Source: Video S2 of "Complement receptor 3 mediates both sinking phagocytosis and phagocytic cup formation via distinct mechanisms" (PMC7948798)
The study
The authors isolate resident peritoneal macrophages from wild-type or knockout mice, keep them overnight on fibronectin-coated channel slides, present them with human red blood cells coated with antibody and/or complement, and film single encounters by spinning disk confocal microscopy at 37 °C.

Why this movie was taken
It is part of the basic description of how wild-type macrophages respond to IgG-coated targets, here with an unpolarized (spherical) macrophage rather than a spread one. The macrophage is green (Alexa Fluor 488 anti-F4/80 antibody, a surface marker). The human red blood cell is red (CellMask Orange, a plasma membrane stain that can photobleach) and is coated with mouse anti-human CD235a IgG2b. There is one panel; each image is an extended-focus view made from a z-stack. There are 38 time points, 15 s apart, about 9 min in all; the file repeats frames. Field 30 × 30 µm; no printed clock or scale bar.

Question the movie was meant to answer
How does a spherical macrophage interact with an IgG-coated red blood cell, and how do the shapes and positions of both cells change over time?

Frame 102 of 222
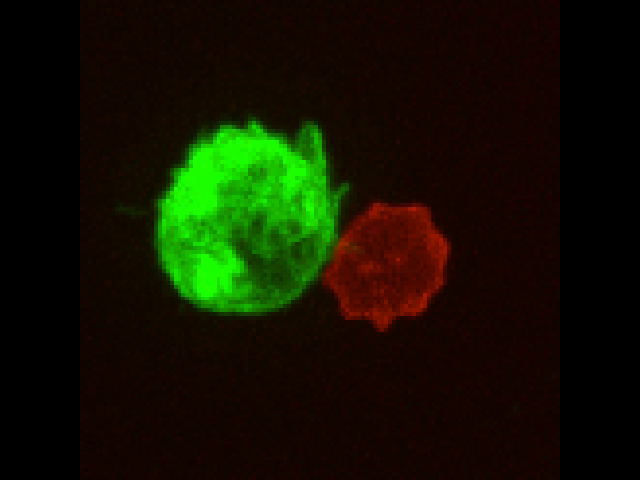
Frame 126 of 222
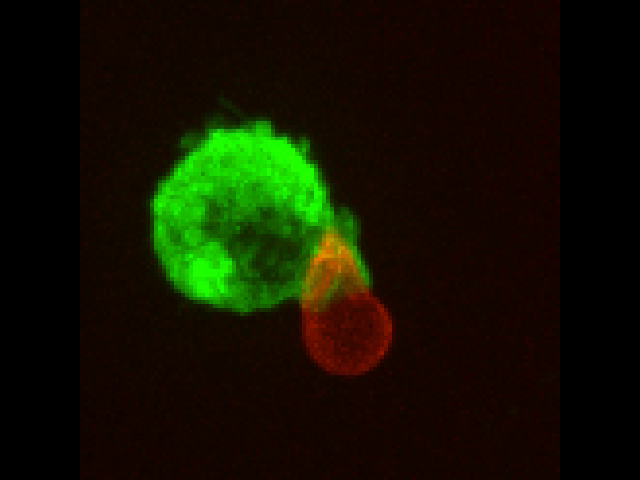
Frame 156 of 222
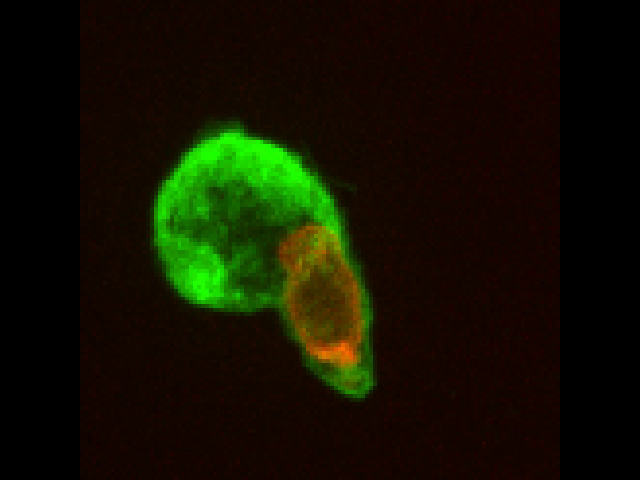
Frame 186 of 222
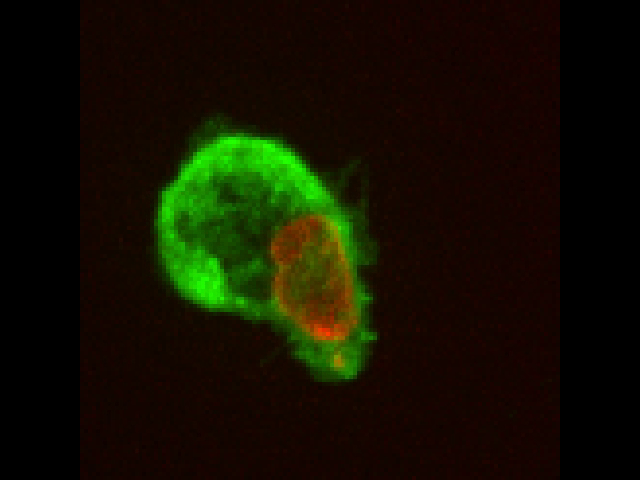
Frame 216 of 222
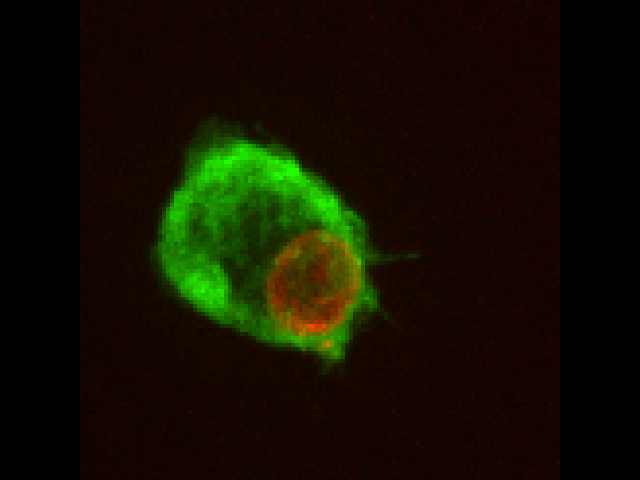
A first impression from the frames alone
Pleated and inflated ends of the red cell swap as the cup closes. Seen: while the cup advances (126-146), the gripped apex is narrow, streaked along its length and rich in membrane dye, while the free end is a smooth inflated sphere. At frame 152, one time point after the sleeve covers the target, the apex opens into a rounded lobe inside the macrophage. The distal end then narrows and its dye gathers into a bright fold (156-171). The notes describe the inner lobe and distal fold but not this reversal. Known: a red cell is a nearly constant volume in a flexible membrane of limited area, so squeezing one end fills the other. Inference: the constriction may travel with the rim. It would first expel contents outward, then drive them inward from behind at closure, while the base of the cup slackens. Target displacement could thus reverse abruptly at closure and be partly hydraulic, without transport along the cytoskeleton.

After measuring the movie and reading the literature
Squeezed red cell shifts inward as cup closes
In two measurable encounters, a macrophage sleeve sliding over an antibody-coated red blood cell first shifted the cell's bulk outward and then inward around closure, and in one of the two the crumpled, dye-rich end clearly switched from the near end to the far end.

The missing evidence first: no 3D stack, actin, myosin or cytosol signal is available, so cause is untested. Only two independent encounters could be measured, and the complete swap occurred in one of them.

A red blood cell is a nearly incompressible bag with spare membrane (established), so its shape records where it is squeezed. In Video S2 the gripped end is at first narrow, streaked and bright and the free end a smooth bulb. The centroid lies 0.25-0.44 um outward at tp21-23, then runs inward to -1.74 um by tp28; the inner share of a volume proxy rises from 13 to 38% and the outer falls from 21 to 1%. The rim covers the tip at tp24. Near/far dye density goes from 129/62 at tp23 to 79/104 at tp26. The centroid result survives all four thresholds; the dye result three of four. Red clipping is at most 1% of pixels. The steady volume proxy and macrophage edge argue against large tilt or drift, but projection cannot exclude modest tilt.

The base did not pop open at frame 152. It widened slowly from tp21 and faster after closure, over several time points.

Video S4, tested again with the exposed bulb included, has the same crumpled base and inflated end. Its centroid also goes outward (10.48 to 11.72 um) and then inward (9.40 um by tp10) with little macrophage drift. But the early part includes outward movement of the whole cell, the turn begins while a bulb is still exposed, and the base stays the brighter end through tp9. So reversal of bulk movement is 2 of 2; exchange of ends near closure is 1 of 2. S5 appears to be the same encounter as S4, and S1, S6 and S15 hide the enclosed cell.

Squeezing by the rim is the best single account of S2 at tp23-27, because the far end retreats about 2 um within a sleeve whose tip hardly moves. It is not the whole account: the base fills early in both encounters, and from tp28 the sleeve itself shortens. Inward pull by the macrophage may contribute.

The source reports squeezing and pinched tips, and Fig. 1B and Fig. 12 show them, without the reversal. On gel beads a travelling ring whose net force turns from outward to inward is already published (PMC8585483). What remains is its counterpart in a fluid-filled cell, with exchange of ends in one encounter: a new case of a known kind, of moderate interest.

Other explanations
1. Inward pull or base relaxation by the macrophage, the far end following (0.25). For: early apex widening in S2 and S4; slow S4 shift. Against: in S2 tp24-27 the distal end retreats about 2.1 um while the apex advances 0.7 um.
2. Tilt in depth or a lobe hidden in projection (0.15). For: projected images only; the paper reports cups pivoting in CR3-KO cells; in S4 tp0-2 the apex and whole cell move outward together (apex 4.36 to 5.47 um). Against in S2: near-constant volume proxy and integrated dye, stable macrophage edge. Not excluded without z-stacks.
3. Dye or display artefact as sole cause (0.05). Widths reverse independently; clipping is <=1% of pixels. Bright ends may partly reflect edge-on membrane.
4. Loss of contents at pinch-off with recoil: not supported in S2 at closure (volume proxy steady); rounding after tp31 may include recoil.

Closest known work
Nearest: PMC8585483 (opened; eLife 2021). Fc-receptor cups constrict soft gel beads; the constriction travels with the rim; net ring force points outward before 50% engulfment, balanced by pull at the base, and inward after; targets can pop suddenly into the cell. Same: moving ring, force reversal. Left as new: the outward-inward shift in a fluid-filled cell (2 of 2) and the exchange of crumpled and inflated ends (1 of 2). Timing differs: here the turn comes near 75-100% cover in S2.
PMC7948798 (opened): source; squeezing and pinch-off only.
PMC3022777 (passages): Dictyostelium cups constricting budded yeast; recalls an erythrocyte pulled into a string by two macrophages; no refilling in passages read.
PMC12869388 (passages): simulated soft-vesicle engulfment, including targets pushed away; no swap in passages read.
PMC8191298 (passages): commentary; elongated and hourglass shapes.
PMC12716991 (abstract opening only): target tension and trogocytosis; different question.

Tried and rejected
Per-frame principal axes mixed the tail bead into the distal end; replaced by a fixed axis. The volume proxy is unusable before tp21 (disc at changing angles). The first S4 tracking clipped the cell late and left out the bulb; its inner share was flat at 14-16% over tp4-8, which had suggested no shift after closure; the repeat with the bulb and macrophage registration found the centroid reversal. That script stopped at tp11 for lack of a valid object, so only tp0-10 are used. In S4 'distal width' is dominated by the thin tail and was not used. My earlier statement that S2 red is unclipped was wrong: it reaches 255 at tp22-24 and tp26.

